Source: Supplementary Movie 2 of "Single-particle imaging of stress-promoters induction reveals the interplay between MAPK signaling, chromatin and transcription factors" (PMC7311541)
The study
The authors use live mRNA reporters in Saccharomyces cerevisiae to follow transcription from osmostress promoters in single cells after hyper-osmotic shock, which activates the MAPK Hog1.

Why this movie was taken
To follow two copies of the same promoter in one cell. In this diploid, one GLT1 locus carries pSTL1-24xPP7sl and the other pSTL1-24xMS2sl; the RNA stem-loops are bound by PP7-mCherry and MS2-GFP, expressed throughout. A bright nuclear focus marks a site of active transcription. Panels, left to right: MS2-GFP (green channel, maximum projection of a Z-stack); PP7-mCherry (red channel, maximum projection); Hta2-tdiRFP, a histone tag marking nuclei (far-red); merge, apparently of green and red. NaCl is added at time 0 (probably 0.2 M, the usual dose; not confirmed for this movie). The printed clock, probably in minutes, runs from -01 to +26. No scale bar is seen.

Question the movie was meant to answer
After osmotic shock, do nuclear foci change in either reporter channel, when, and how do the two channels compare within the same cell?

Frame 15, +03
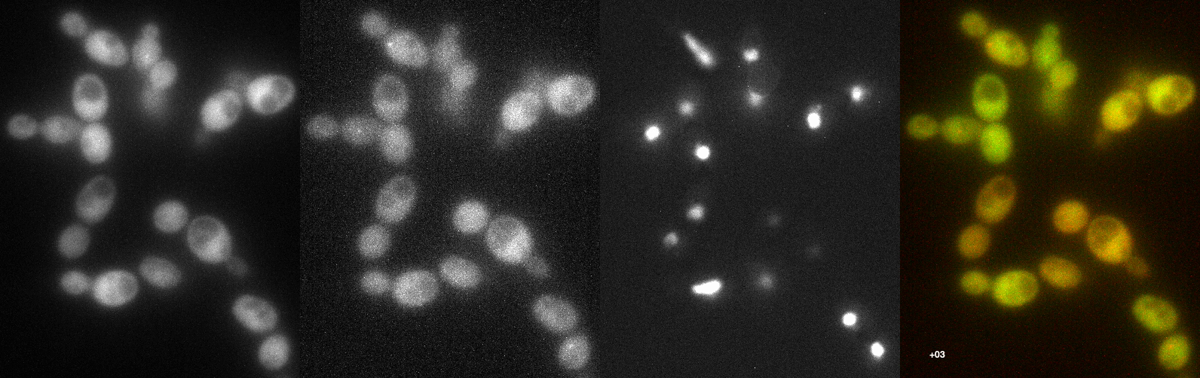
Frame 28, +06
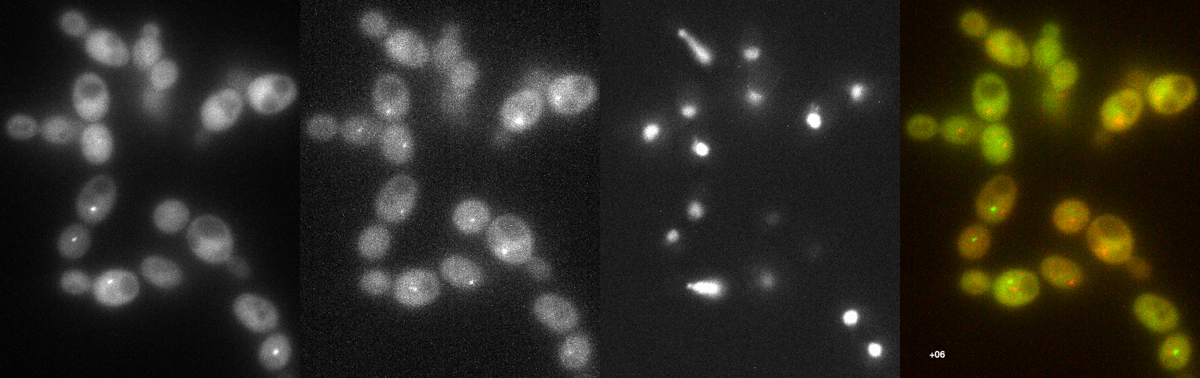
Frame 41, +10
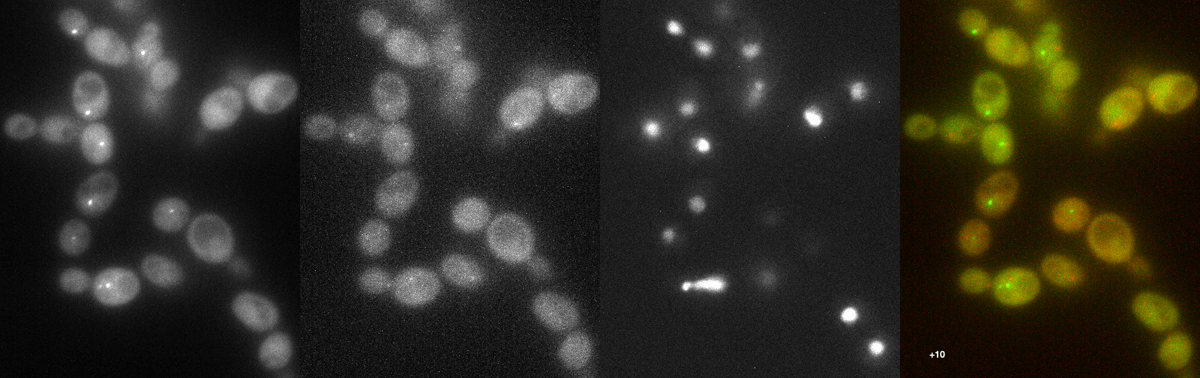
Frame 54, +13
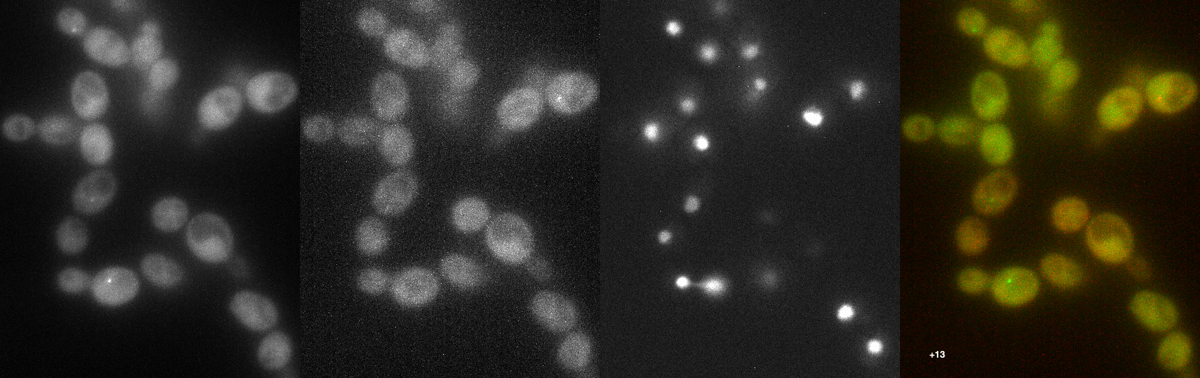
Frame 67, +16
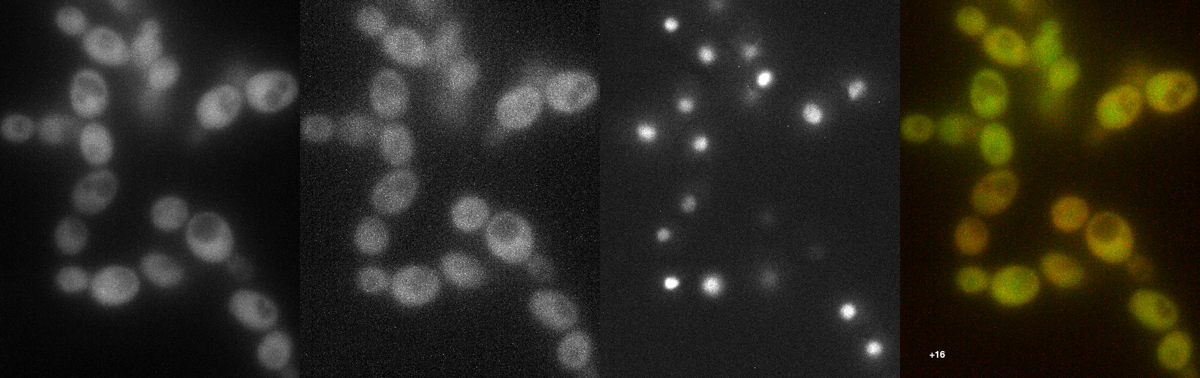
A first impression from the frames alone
After segregation only one of two sister pSTL1 copies seems to keep transcribing, the bud copy in one cell and the mother copy in the other. Seen: in the upper cell the MS2-GFP focus moves through the neck and persists in the bud to about +13, with no clear partner in the mother. In the lower cell two MS2-GFP foci are seen near +9 to +10, but later only the mother mass keeps one, to about +14. Established: by anaphase each locus is replicated, so each reporter exists as two sister copies. Inference: sisters sharing the same promoter history and, until recently, the same nucleus can stop at different times, so much of the stopping may be intrinsic to the copy. The opposite polarity in the two cells argues against a fixed mother or bud bias, though with only two cells.

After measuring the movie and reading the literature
Sister gene copies can differ during division
In two yeast cells dividing during salt stress, the freshly separated copies of a reporter gene gave unequal signals in three of four cases looked at, but with so few cases and no mark on the gene itself the cause cannot be told.

Three needed tests cannot be run on this movie: marking the gene independently of its transcription, viewing both sisters in depth, and comparing many dividing cells with Hog1 measured. What follows is a count in two cells.

A yeast cell dividing during the salt response has already replicated its reporters, so each colour should exist as two sister copies. The two dividing cells give four such sets. Three are unequal and one is nearly synchronous.

In the upper cell the MS2 focus lights beside the neck, enters the bud and fades by about +13 min, while the mother nucleus stays at background, 10-13 grey levels against up to 83. A second focus was never seen, so the first reader's 'keeps transcribing' is wrong here: this would be unequal activation. In the lower cell two MS2 foci are resolved for about two minutes. The neck-side one disappears and the mother-side one continues about four minutes more. One warning: the survivor also dimmed as its partner vanished, so a shared focus change may have played a part, although only the survivor came back.

PP7, unused by the first reader, shows a split pair in both cells. In the upper cell the mother-side member is lost while Hta2 is still one stretched mass, though that spot is only moderately above noise. In the lower cell the two members fade within one to two minutes of each other, which speaks against a strong general asymmetry.

Could a silent sister have been missed? Artificial in-focus spots of 25 grey levels were found 97-100% of the time in the silent nuclei. Defocused ones were not simulated.

Other movies contain no focus splitting in anaphase. Among mother-bud pairs, one of three pSTL1 pairs and none of two pGPD1 pairs had a silent partner.

The paper's diploid figure, opened in a check, shows that homologous copies activate without correlation, 49% of cells using one colour only. Methods say mitotic cells were removed because of 'locus and PP7 signal duplication'. Independence of gene copies is thus the paper's conclusion, and independence is also measured for alleles and assumed after replication in mouse cells (PMC4801054). What is left is a small live glimpse of presumed sisters differing through division. Copy-to-copy noise is the likeliest cause, at about 60%; it is inferred, not shown, and claimed only for these two cells.

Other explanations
(1) Silent sister out of focus or too weak, about 20%. FOR: maximum projection only; shared dip in frames 44-46; larger frame-to-frame change at frames 35-37. AGAINST: the silent nuclei are compact and fairly sharp in Hta2 and injected in-focus spots are found. The six-plane, +/-1.2 um stack is stated for PP7-GFP strains, not for this diploid specifically.
(2) Mother/bud difference in signalling or nuclear environment, about 10%. AGAINST: opposite polarity, 2 cells; losses in joined nuclei, 2 of 4 sets. FOR: no Hog1 marker, tiny n.
(3) The weak lower MS2 focus is a released RNA cluster, not a locus, about 5%. FOR: about 30 grey levels, no DNA mark. AGAINST: lasts about 8 frames and moves toward the neck, as the PP7 member did.
(4) Both MS2 sisters at one pole or unresolved in the upper cell, about 5%. AGAINST: PP7 foci had split in that nucleus by frame 21. FOR: that is the other homologue.
(5) Anaphase stretching or condensation silences one copy: not excluded, not tested.
(6) Bleaching alone: unlikely, because partners in one field differ at the same time.

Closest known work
PMC7311541 (source, passages opened): nearest. Same promoter, locus and movie; independence of homologous copies, duplication in mitosis named and excluded. PMC4801054 (Skinner 2016, passages opened): Oct4/Nanog alleles independent in G1; model assumes copies independent after replication; fixed mouse cells. PMC12000877 (abstract only): burst frequency per allele about halves after replication. LEFT AS NEW: only the live view of presumed sister copies differing through anaphase in 3 of 4 sets from 2 cells. Searches returned no live yeast study of this, but match only titles and abstracts.

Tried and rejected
Bleed-through of MS2-GFP into PP7: at 8 of 10 bright MS2 locations the local PP7 mean was 6-15; at two it was higher (19.8 and 45), where a real PP7 focus or bleed-through could not be separated. The faint PP7 spot (24-28) moving with MS2 into the upper bud is therefore not used. Repeated reporter frames: none; the sudden nuclear split at frame 41 is only the next Hta2 update. Saturation was not tested focus by focus; the panels reach 255 and are display-scaled 8-bit, so brightness ratios are approximate. Movie 1 pairs not used as anaphase replicates: nuclei look already divided. Search for more same-colour pairs in the main movie: only these two cells at the thresholds used.

